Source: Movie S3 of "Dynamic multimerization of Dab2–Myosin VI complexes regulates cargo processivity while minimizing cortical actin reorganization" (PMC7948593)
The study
The authors use purified proteins to test how the myosin-interacting region (MIR) of Dab2 affects myosin VI, with binding assays, single-molecule motility, DNA-origami cargos and reconstituted actin networks.

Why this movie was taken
It belongs to a set of three of the same spot: the Dab2 MIR-GFP channel, the Cy3-myosin VI full-length channel, and, here, the merge of the two. There are no cells. Biotinylated actin filaments are fixed to a neutravidin-coated coverslip, and Dab2 MIR-GFP plus Cy3-labelled full-length human myosin VI is added at 50 pM in a motility mix with ATP. Imaging is dual-colour TIRF, both channels at once, acquired at 10 frames per second according to the methods. Green is presumably Dab2 MIR-GFP and red Cy3-myosin VI, with overlap yellow; the legend does not state the colours. No actin label is described for this assay. The crop is very small (14 by 26 pixels), with no clock or scale bar.

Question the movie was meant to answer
How do the adaptor and motor signals relate to each other in position and over time, and does either change position?

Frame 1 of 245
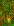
Myosin VI is the actin motor that walks toward the pointed end of filaments, opposite to most myosins, and in cells it works with Dab2 on clathrin-coated endocytic cargo. From other work, full-length myosin VI alone is largely a folded, autoinhibited monomer. Reports differ on what Dab2 does to it: one finds that a Dab2 fragment can unfold the tail, though weakly (PMC9342898), while structural studies find that Dab2 binds poorly to the folded motor and hardly raises its ATPase, so it may mainly capture motors that have already opened (PMC10593786, PMC10853514). Dab2 is also reported to pair two motors (PMC8908270), so that one head can hold actin while the other steps, powered by ATP. Here the Dab2 fragment stands in for cargo, and immobilised actin offers a track. At 50 pM, motors should land singly and sparsely, so the test is whether adaptor and motor stay together, and whether they travel or merely sit bound.

At the start, one compact spot carries both Cy3-myosin VI and Dab2 MIR-GFP signal well above the noise, consistent with an adaptor–motor complex held at the surface, probably on actin, which is not visible. The Cy3 signal leans to one side of the spot and GFP to the other, but so small an offset could be noise or channel misalignment. A weaker Cy3 patch at the crop's edge lacks clear GFP and may be a motor without labelled adaptor. One frame cannot reveal movement, polarity or stoichiometry.

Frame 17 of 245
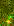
Adaptor and motor stay together over this interval, about 1.6 s if playback keeps the 10-per-second acquisition rate. Dab2 MIR-GFP and Cy3-myosin VI keep overlapping or adjoining in one region, so the complex probably remains bound, most likely to the unseen actin, rather than being a brief collision from solution. The combined spot now lies about two pixels nearer the close end of the crop, but its centre wandered back and forth by a similar amount on the way, so this is not yet convincing walking. A few roughly 30 nm myosin VI steps, as known from other work, could hide in this jitter.

The Cy3 lean seen at the start recurs but is reversed now, which argues against a fixed channel offset or a resolved molecular arrangement. A separate GFP patch beside the complex could be an adaptor visiting the surface, or noise. The earlier Cy3 patch at the edge comes and goes, so it is weak evidence for a second motor.

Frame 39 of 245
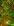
Adaptor and motor stay together, and the complex may be creeping along its track. Cy3-myosin VI and Dab2 MIR-GFP share one compact spot throughout these 22 frames (about 2.2 s at 10 per second). Its centre shifts by only one to two pixels, but mostly in the same direction as the earlier net displacement and with less back-and-forth. This modestly strengthens the case for walking. Progressive steps toward the filament's pointed end would explain it, but stage drift or a flexible tether remains possible, since neither actin nor a fixed reference is visible.

The balance between the two signals swings repeatedly, with Cy3 sometimes spreading to one side of the shared core, so it gives no evidence that either partner detaches or joins. Photon noise and dye fluctuations are likelier causes. The separate GFP patch seen beside the complex does not persist, consistent with noise or a brief adaptor visit rather than stable binding.

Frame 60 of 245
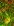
The complex stays bound without progress, and a second signal carrying both labels appears close by. Over these 21 frames (about 2.1 s at 10 per second), the main Cy3-myosin VI and Dab2 MIR-GFP core holds nearly the same place, so the creep seen earlier has stopped. A motor dwelling on actin would explain this, as would a complex stuck to the surface, and a few short steps could be hidden.

From about frame 43 a weaker lobe recurs roughly one spot width from the core, toward the far end of the crop. GFP shows it most clearly around frames 45–51 and again at the end, and Cy3 is also raised on that side. A second adaptor–motor complex on the same or a neighbouring filament is plausible, because both labels show it repeatedly. Two attachments of one flexible complex, or noise breaking up one spot, remain possible.

The core's two labels dim at different moments, GFP around frames 40–45 and Cy3 around 52–55, and both recover in place. That fits dye or focus fluctuation better than repeated unbinding. A Cy3 patch far from the complex appears only at the end and could be noise or a brief motor visit.

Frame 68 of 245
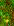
The complex starts to move: over these 8 frames (about 0.8 s at 10 per second), the core carrying both Cy3-myosin VI and Dab2 MIR-GFP shifts about a third of a spot width toward the far end of the crop, in both labels. A motor beginning to step along actin would do this. The shift is still small, it runs opposite to the first drift of the spot, and the nearby second lobe disturbs its measurement, so walking is not yet established.

For most of the interval that second lobe, about one spot width ahead of the core, is bright in GFP and also raised in Cy3, then it is lost at the end. Its repeated return at one site over more than two seconds makes a second adaptor–motor complex that has now left the surface fairly plausible. Merging with the advancing core is another possibility.

A fainter GFP patch without Cy3, well to one side, is probably Dab2 fragment held on the surface without a labelled motor. The distant Cy3 patch vanished at once, consistent with noise or a fleeting motor visit.

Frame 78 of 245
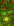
The adaptor and motor keep moving as a unit, extending the shift that began just before, so walking becomes more plausible. The core shared by Cy3-myosin VI and Dab2 MIR-GFP advances a little under half a spot width toward the far end of the crop over 10 frames (about 1 s at 10 per second), with the two labels agreeing. A run of ATP-driven steps toward the filament's pointed end would produce this. The spot's earliest displacement was in the opposite direction; since a motor rarely walks backward for long on one filament, that first movement was probably a tether settling or a different attachment. A faint GFP patch to one side keeps roughly the same place during part of the movement, which counts modestly against stage drift.

The core swings from GFP-rich to Cy3-rich and back to a bright signal from both labels, so neither partner has lastingly dissociated. The second lobe seen beside the core no longer persists, as if that complex had left or merged with this one. The separate Cy3 and GFP patches at the end do not overlap and could be noise.

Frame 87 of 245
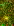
The adaptor and motor continue forward together at an unchanged pace, and brief losses of adaptor signal reverse too quickly to suggest a real exchange. Over these 9 frames (about 0.9 s at 10 per second), the shared core moves about a third of a spot width in its established direction. Cy3-myosin VI and Dab2 MIR-GFP give the same displacement, so this is a real change of place, as expected of a motor stepping along actin, with individual steps hidden.

Twice, at frames 83 and 86, the spot becomes dominated by Cy3 with little GFP, and one frame later both labels are bright again at the same place. If Dab2 had left, a new molecule would be very unlikely to arrive from a 50 pM solution within about 0.1 s, so GFP blinking or photon noise is the better explanation. Compression could also distort the colour balance.

The separate Cy3 and GFP patches fade early without joining the complex, so they are no evidence of further partners.

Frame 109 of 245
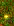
The complex slows to a creep without losing either partner. Over these 22 frames (about 2.2 s at 10 per second), the core shared by Cy3-myosin VI and Dab2 MIR-GFP moves only about half a spot width in its established direction, roughly half its earlier pace, and hardly shifts sideways, as expected on a straight filament. Both labels show the same slowing, so it is unlikely to be localisation error in one channel. Longer dwells between ATP-driven steps would do this, for example if the two heads are briefly out of step or the tail pulls against the surface, but single steps cannot be seen to tell.

Both labels are mostly brighter than before the run, so the complex is securely held near the surface. Twice the Cy3 and GFP signals sit side by side, but they coincide again by the end. Noise and compression explain this better than the partners separating, and neither label is lastingly lost.

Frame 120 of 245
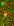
The adaptor–motor complex speeds up, and walking on actin is now the best explanation. Over these 11 frames (about 1.1 s at 10 per second), the core shared by Cy3-myosin VI and Dab2 MIR-GFP moves more than half a spot width in its established direction, over twice the pace of the previous interval, with little sideways change. Repeated ATP-driven steps would do this, presumably toward the unseen pointed end.

A GFP patch without Cy3 lies ahead of the complex and brightens late in the interval while keeping its place. It is probably Dab2 fragment held on the surface alone or with an unlabelled motor. Because it stays put while the complex moves toward it, stage drift is an unlikely cause of the movement. It also makes a useful contrast: the adaptor signal that travels is the one paired with a motor.

The spot turns Cy3-rich, recovers both labels, gains a GFP-rich flank, then ends Cy3-rich with a Cy3 lobe ahead. Such rapid reversals suggest noise, so neither partner has demonstrably left.

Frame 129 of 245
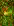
The complex keeps up its fast advance with both partners aboard. Over these 9 frames (about 0.9 s at 10 per second), the core shared by Cy3-myosin VI and Dab2 MIR-GFP moves about half a spot width in its established direction, well above its average pace and in both labels alike. A stretch of myosin VI stepping with few long dwells would produce this. The GFP patch ahead holds its place until it fades near the end, so drift of the stage does not explain the movement.

A Cy3-rich edge recurs on the advancing side but is absent midway, when the spot is compact and GFP-richer. It is tempting to read this as the motor leading its cargo, but a complex tens of nanometres long should not be resolved here, so noise or compression is likelier. Late in the interval a GFP patch without Cy3 appears to one side, more than a spot width from the core. It is better read as a separate adaptor landing on the surface than as a second adaptor on this complex.

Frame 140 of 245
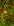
The complex slows but keeps moving, while most of its adaptor signal is lost within a single frame and stays low. At frame 132 Dab2 MIR-GFP drops to less than half its previous level and remains there to the end, about 0.9 s at 10 per second, while Cy3-myosin VI keeps its brightness. One GFP going dark, or one of several adaptors leaving, would give such an abrupt change. Noise alone is less likely over so many frames. Some GFP seems to remain in the core, so the motor is probably not stripped of all adaptor. Recovery at this site would argue for blinking rather than bleaching.

Over these 11 frames the core advances about a third of a spot width in its established direction with little sideways change. The motor thus continues while its adaptor signal is low, as expected if stepping depends on the heads from moment to moment.

A GFP patch to one side stays in place throughout while the complex moves past it, again against stage drift. Cy3 patches behind the complex come and go without joining it.

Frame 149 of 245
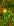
The adaptor is still with its motor: Dab2 MIR-GFP signal returns at the same core from frame 143, after about 1.1 s low, and climbs to its earlier strength by the end. Cy3-myosin VI stays present throughout. GFP blinking is therefore a better account than bleaching or lasting dissociation. At 50 pM, a replacement adaptor reaching this one complex within about a second is unlikely, though not impossible.

The complex advances about a third of a spot width over these 9 frames (about 0.9 s at 10 per second), mostly in the second half, with little sideways change. Both labels agree, as expected of a motor stepping on actin after a short dwell.

A Cy3-rich flank appears beside the core only in the last frame, too briefly to show a second motor. The Cy3 patch behind the complex fades without joining it, while the GFP patch to one side remains where it was.

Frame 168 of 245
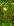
The adaptor–motor complex keeps advancing with both partners aboard, as expected if myosin VI is walking processively and carrying its Dab2 fragment. Over these 19 frames (about 1.9 s at 10 per second), the shared core moves a little over half a spot width in its established direction. It creeps at first, nearly pauses around frames 156–165, then advances by the end, with little sideways change.

Since frame 68 the complex has travelled more than three spot widths in 10 s. If a spot is near 300 nm across (a guess), that is about 100 nm/s, plausible for myosin VI and equivalent to dozens of steps. Such a run would need at least two cooperating heads, so Dab2-assisted pairing is likely, though motors are not counted here. Two GFP patches without Cy3, one beside the path and one at the crop's edge, keep their places while the complex moves on, so steady stage drift is an unlikely alternative.

Cy3-myosin VI and Dab2 MIR-GFP overlap throughout, so the earlier low-GFP spell left no lasting loss of adaptor. The Cy3 flank is gone by frame 152, so it was not a stable second motor.

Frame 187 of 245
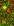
The complex continues its slow advance with motor and adaptor still together, as expected of processive myosin VI hauling the Dab2 fragment along actin. Over these 19 frames (about 1.9 s at 10 per second), the shared core moves about half a spot width in its established direction. It creeps gradually, nearly stalls around frames 174–183, spreads backward along its path near frame 184, then is compact and farther ahead by the end. Sideways change is small, fitting a straight filament. The pace is below the run's average, with individual steps hidden.

From about frame 181 the core becomes GFP-richer, but Cy3-myosin VI signal persists, so partial dye dimming or noise explains this better than motor loss.

A compact patch with both labels appears far behind at frame 184 and is much fainter at 187. It could be another complex visiting briefly, or noise. The Cy3 patch beside the core appears only at the end and does not establish a second motor.

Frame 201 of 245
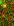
The complex dwells and then surges forward with motor and adaptor together, as expected of a myosin VI run broken by pauses. Over these 14 frames (about 1.4 s at 10 per second), the core shared by Cy3-myosin VI and Dab2 MIR-GFP barely moves until about frame 194, then advances more than half a spot width in about 0.7 s in the established direction. Both labels show the stall and the surge, so localisation error in one channel does not explain them. A burst of ATP-driven steps after a longer dwell would.

The GFP-rich phase gives way to a balanced, then Cy3-richer core, supporting dye fluctuation or noise over motor loss. The Cy3 patch beside the core is gone by frame 189, so it was not a stable second motor.

A bright GFP patch without clear Cy3 appears ahead by frame 196 and persists. This could be Dab2 held at the surface alone or with an unlabelled motor, though the crop cuts it off. From about frame 198 a Cy3 signal without GFP also appears at the far edge, on the complex's line of travel, perhaps another motor on the same track.

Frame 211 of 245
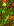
The complex moves on with motor and adaptor tightly together, as expected of myosin VI stepping along actin and carrying its Dab2 fragment. Over these 10 frames (about 1 s at 10 per second), the shared core advances about 0.4 of a spot width in its established direction. It barely moves until about frame 204, then creeps forward without visible reversal and with little sideways change. The pace is close to the run's average, with individual steps hidden.

The Cy3-richer core becomes bright in both labels from frame 204 onward, again favouring dye fluctuation or noise over exchange of partners.

The GFP patch ahead is gone by frame 206, so that adaptor was held for less than a second. The Cy3 signal directly ahead, at the crop's edge, is present for most of the interval apart from a gap around frames 208–210. It lacks GFP and may be another motor on the same track. A separate Cy3 spot without GFP lands far behind and to one side from about frame 205 and holds its place while the complex advances, which argues against stage drift. It is probably a motor bound without a labelled adaptor.

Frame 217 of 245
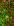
The complex now appears to let go of actin with adaptor and motor still together, though a brief dimming is not yet ruled out. The core shared by Cy3-myosin VI and Dab2 MIR-GFP edges onward and is still bright in both labels at frame 215, is faint at 216 and is gone at 217. Loss of both signals within about 0.2 s (at 10 per second) fits the motor's heads detaching and the whole complex diffusing out of the evanescent field better than two dyes bleaching independently. At its pace it would have needed about two seconds more to walk out of the crop.

Return at this site would argue against detachment. Compression may also smear the timing.

The Cy3 signal directly ahead, without GFP, outlasts the core and is still detectable at 217, so it seems to be a separate motor rather than part of the complex. Whether the complex ran into it and was knocked off is only a guess. Far behind, a Cy3 spot and a GFP patch stand more than a spot width apart and hold their places, probably a motor and an adaptor bound separately; a second GFP patch flares at the crop's near end.

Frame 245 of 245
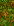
The run has ended: neither label returns where the complex disappeared, apart from a lingering Cy3 signal at the crop's edge that lacks GFP and is last seen at about frames 218–222. Detachment of the whole complex from actin remains the best reading, although bleaching is not excluded.

A compact spot with both Cy3-myosin VI and Dab2 MIR-GFP then appears at about frame 221, some two spot widths back along the path already travelled and slightly to one side. It lasts about 0.6 s (at 10 per second), perhaps edges forward in the run's direction, and is gone at 227. The complex cannot have walked there in the time. The released complex may have diffused and rebound briefly to actin, or a new adaptor–motor complex may have landed. Its arrival and loss with both labels fit a pair that binds and leaves as a unit.

Later signals look like single partners: a GFP-rich spot much farther back at about frames 237–241 and a Cy3-rich patch at 239–240. Neither travels clearly or lasts, so there is no second run.

Across the movie, adaptor and motor shift together more than five spot widths in one direction, while single-label spots hold their places. This supports a walking complex, although filament polarity and motor number remain untested here.

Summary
Myosin VI uses ATP to step toward the pointed end of actin. From other work, the motor alone is folded, Dab2 can pair it, and sustained stepping needs at least two heads. Whether Dab2 opens the folded motor (PMC9342898) or mainly binds motors already open (PMC10593786, PMC10853514) is disputed. Here the Dab2 MIR-GFP fragment stands in for cargo. Times assume 10 frames per second.

From 0 to about 6 s (frames 1–60), one complex carrying both Dab2 MIR-GFP and Cy3-myosin VI stayed bound. It shifted less than one spot width toward the near end, then dwelt. A second, weaker lobe with both labels recurred about one spot width away until about frame 66. From about 6 to 21.4 s (frames 60–215) the complex reversed that shift and advanced more than five spot widths, nearly straight, as expected on a filament. The average was about a third of a spot width per second, or roughly 100 nm/s if a spot is near 300 nm (a guess). It was similar in both halves of the run but uneven within them: slow around frames 87–109, fast around 109–129, stalled around 186–194, then a surge to 201.

Both labels disappeared together between frames 215 and 217. A dual-labelled spot then appeared about two spot widths back along the path at frames 221–226, a rebinding or a new arrival. Release from actin is likely, but bleaching is possible.

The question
The movie answers this clearly for this one complex in terms of position and movement, and partly in terms of mechanism. The adaptor and motor signals overlap or adjoin from the start until both vanish, and they change position together, with the two labels showing the same slowing and speeding. GFP fell abruptly to less than half at frame 132 and recovered from 143 while Cy3 stayed bright and the complex kept moving, so neither partner lastingly left. Spots with only GFP (for example frames 128–157) or only Cy3 (frames 205–216) held their places while the complex moved, which makes stage drift an unlikely cause. The simplest reading is that myosin VI walks while carrying the Dab2 fragment. Actin, filament polarity and motor number are not visible, and without a no-Dab2 comparison the movie cannot show that Dab2 causes the movement.

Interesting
1. The complex sat for about 6 s with both labels before its sustained run, and a second dual-labelled lobe stood beside it late in that wait and vanished as the run began. A second motor joining, two complexes of which one left, or one complex changing attachment would all fit. Confidence is low, with one event and overlapping spots. Waiting times could be compared across many complexes, motor concentrations and a forced-dimer myosin VI, with bleaching steps used to count motors.

2. Both labels disappeared together, and adaptor signal stayed with the motor for the roughly 15 s run, although other work finds Dab2 a weak partner of myosin VI (PMC9342898). The pair on actin may be steadier than in solution, or several adaptors may be aboard, as the partial GFP drop at frame 132 hints. Confidence is moderate for co-travel and low for the ending. Measuring run and bond lifetimes at several laser powers would separate release from bleaching.

3. The pace varied, with the clearest stall and surge around frames 186–201. Because Cy3 and GFP agree, these changes are probably real rather than localisation error. Head-gating, filament obstacles or a pulling tether could cause them. Confidence is moderate that the pace varied and low for the cause. High-precision tracking with labelled actin and fiducial beads, at varied ATP, would resolve steps.

